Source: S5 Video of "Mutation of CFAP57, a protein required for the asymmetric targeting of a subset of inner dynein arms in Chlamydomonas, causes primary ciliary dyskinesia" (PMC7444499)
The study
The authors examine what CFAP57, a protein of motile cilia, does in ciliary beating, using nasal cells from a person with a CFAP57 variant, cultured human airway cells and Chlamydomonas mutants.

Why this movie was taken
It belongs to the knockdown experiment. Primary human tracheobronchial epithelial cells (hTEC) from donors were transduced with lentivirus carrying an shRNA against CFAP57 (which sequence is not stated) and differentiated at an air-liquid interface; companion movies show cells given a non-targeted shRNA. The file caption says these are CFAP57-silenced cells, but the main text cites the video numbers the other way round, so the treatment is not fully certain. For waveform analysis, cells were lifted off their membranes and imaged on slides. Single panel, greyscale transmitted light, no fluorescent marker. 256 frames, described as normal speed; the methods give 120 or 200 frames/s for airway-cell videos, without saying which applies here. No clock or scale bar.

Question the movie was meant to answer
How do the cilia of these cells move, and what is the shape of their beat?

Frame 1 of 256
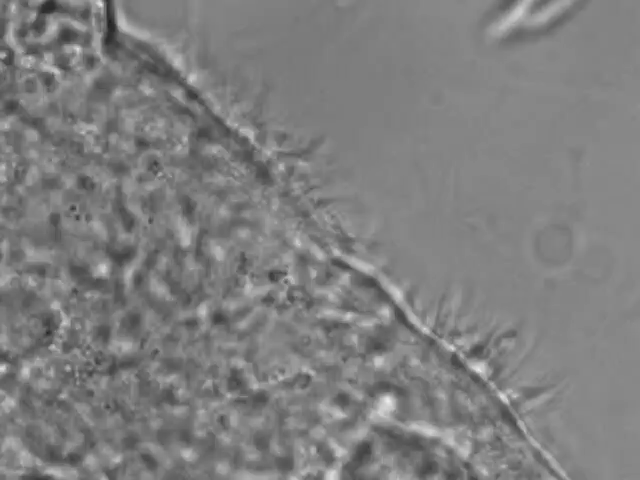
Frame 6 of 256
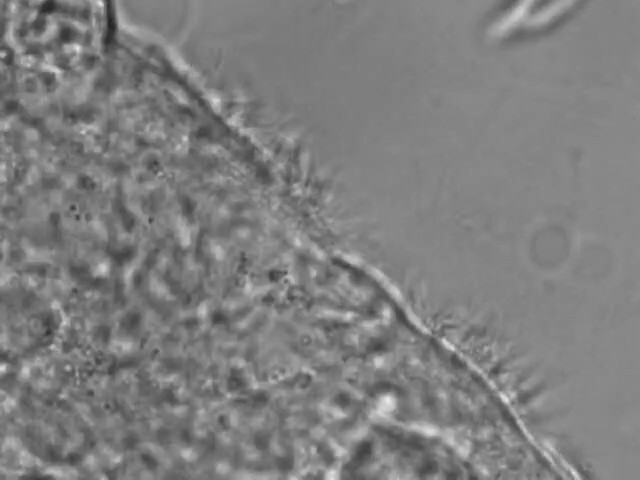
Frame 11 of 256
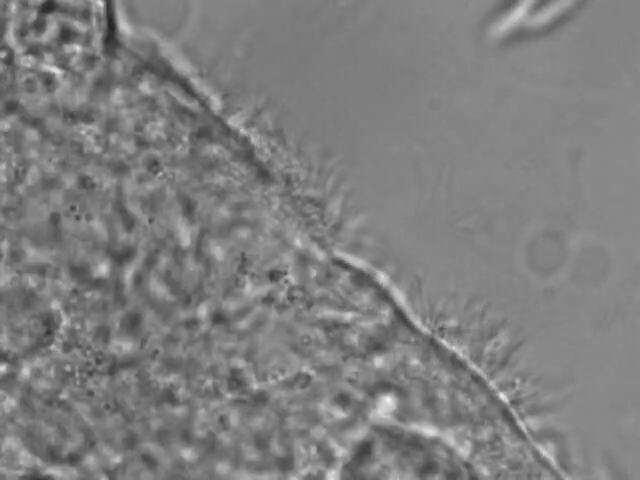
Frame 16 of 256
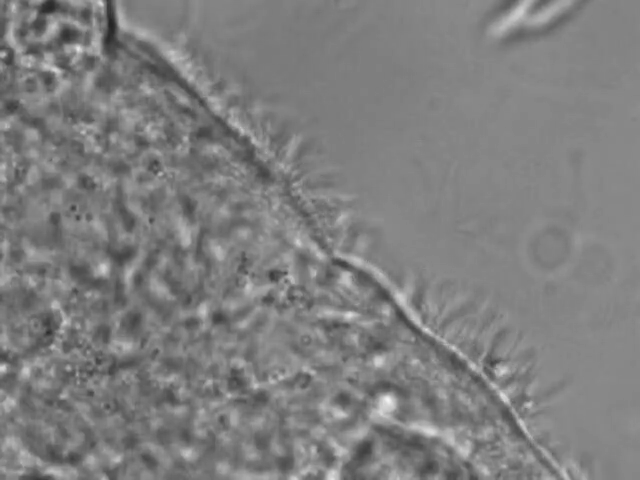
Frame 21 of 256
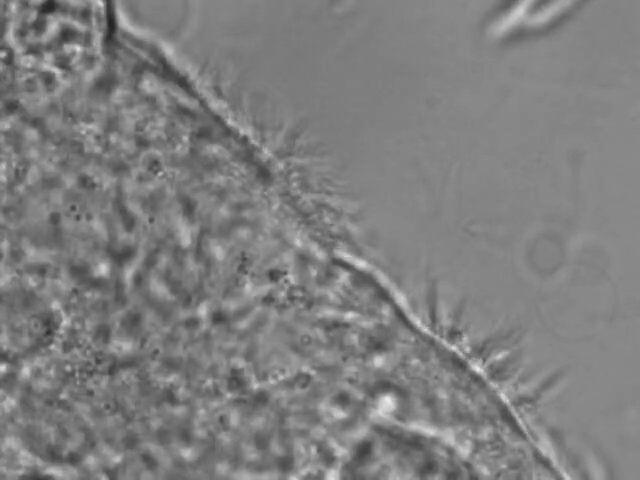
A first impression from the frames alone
One sheet holds three beat rates, with the fast stretch near the rate measured in the control recording. My notes give periods of about 12 frames for the upper border, 24 for the middle tuft and 20-23 for the lower tuft. Temperature, ATP supply and medium are shared, so the difference is probably local to cells. The control recording repeats every 13-14 frames, so the upper border resembles control and the rest is slower. I infer that knockdown may be mosaic, with poorly silenced cells beside silenced ones. Differences in cilium age, length or load could also do this. If the mosaic is real, the movie contains its own internal control.

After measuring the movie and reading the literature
Neighbouring airway cells beat at very different speeds
In one sheet of cultured airway cells labelled as lacking most of the protein CFAP57, 2 of 5 mapped stretches of cilia beat about twice as fast as the other 3, but the one control sheet also holds both kinds (4 fast and 2 slow of 6), so beat speed cannot show which cells lost the protein.

Two things this claim needs could not be tested: CFAP57 protein in the filmed cells, and more than one sheet per treatment. The one control available speaks against the mosaic reading.

What is seen is solid. Cilia in this sheet do not share one rate. Along the border the upper stretch repeats every 11.7 frames, the middle every 24.7 and the lower every 19.5-22.5; a second fast stretch at 11.6 frames lies at the lower right, and cells overlapping the fast border at upper left repeat every 20.9. By tile map, 2 of 5 domains are fast and 3 of 5 slow. The obvious trap is that 12 is half of 24, as when a cilium crosses a pixel twice per beat. In the upper stretch half-frequency power is 3% of the peak and the pattern recurs better after 12 frames than after 24, so that rate is real; the lower-right stretch is less clean (26%). The upper boundary is sharp, the lower-right one gradual.

The first reader took the control to repeat every 13-14 frames. Measured the same way, the non-targeted sheet has 4 of 6 fast domains and 2 of 6 slow ones, at 20.7 and 24.0 frames. A slow cell is therefore not by itself a silenced cell, nor a fast one an escaped cell, and the movie does not contain its own internal control. The fast domains here are also slightly faster than the control's.

By area the sheets differ: 78% of periodic tiles are slow here, 13% in control. By domain the difference is 3 of 5 against 2 of 6, not significant. At 120 frames/s the tile averages, 6.4 and 8.5 Hz, fall near shRNA2 and GFP in Fig 4D, but the Methods tie 200 frames/s to lifted cells, where the match fails. A shift caused by silencing is a lead only.

The paper reports lower average beat frequency in silenced cultures, one value per field, and no rate map. Puromycin resistance in the vector and the empty CFAP57 field of Fig 4C argue against many unsilenced cells; 25-30% residual mRNA leaves room for some. Stable frequency patches are known in zebrafish nose and mosaic motility after lentiviral rescue. What remains new is the instance. My reading is ordinary local variation. Mapping rates in several sheets of each treatment, then staining the same cells for CFAP57, would decide.

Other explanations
1. Mosaic knockdown, fast cells having kept CFAP57: about 0.15. For: 2 of 5 domains near the control's main rate; 25-30% residual mRNA across donors (Fig 4A'); mosaic sheets after lentiviral DNAI1 rescue (PMC2650261). Against: 2 of 6 control domains are slow with no targeting; the fast domains (11.6-11.7) are a little faster than every main control domain (12.4-15.9), not equal to them; puromycin resistance in the vector (selection itself is stated in the related CCDC65 study); no CFAP57 in the silenced field of Fig 4C and almost none in lane 2 of 4B. Protein untested here.
2. Cilium length, load or orientation: about 0.1 as main cause. For: motion reaches 8-30 px in fast stretches, 40-62 in most slow ones. Against: the slow stretch 335-400 reaches only 20 px; tilt, focus and edge choice confound it.
3. Frequency doubling by the pixel method: under 0.05. Rejected for the upper stretch, less cleanly for the lower right.
4. Swapped labels (main text cites S3/S4 as silenced): about 0.1. The slow-rich sheet would then be the control.
5. Damage on lifting cells: untested, about 0.1; would act on both sheets.
These overlap and need not sum to one.

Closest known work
Nearest: PMC9940908 (opened), zebrafish nose: CBF is heterogeneous but forms stable frequency patches, and single cells match their patch. Same: stable local rate domains in one epithelium. What is left as new: only the instance, two cultured human airway sheets, one labelled CFAP57-silenced, with 2 of 5 and 4 of 6 fast domains.
PMC2650261 (opened): lentiviral DNAI1 rescue; mosaics of immotile and beating cells because about half were not transduced. Differs: rescue, on/off.
PMC3753302 (opened): CCDC65 shRNA in hTEC with puromycin; CBF differs between shRNA groups, ascribed to degree of suppression. Differs: between cultures, not inside a sheet.
PMC10394421 (opened): method giving CBF maps and distributions of airway cultures; no knockdown.
PMC5364668 (opened): nasal spheroids; group CBF in the passages read.
PMC9977434 (not opened, abstract): CFAP57 loss in sperm flagella, no overt ciliary symptoms.

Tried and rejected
Pixel-wise frequency map: misled by harmonics and sheet motion, replaced by border spectra and tile autocorrelation. Frequency doubling: rejected for the upper stretch. Key-frame flicker and repeated frames as the cause: rejected. First tile script crashed, rerun fixed. Motion height as cilium length: too confounded. Tile counts as a test of silencing: rejected, tiles in one cell are not independent, and domain counts show no significant difference. Phase coherence to count cells: not completed. S4 and S6 as replicates: rejected.

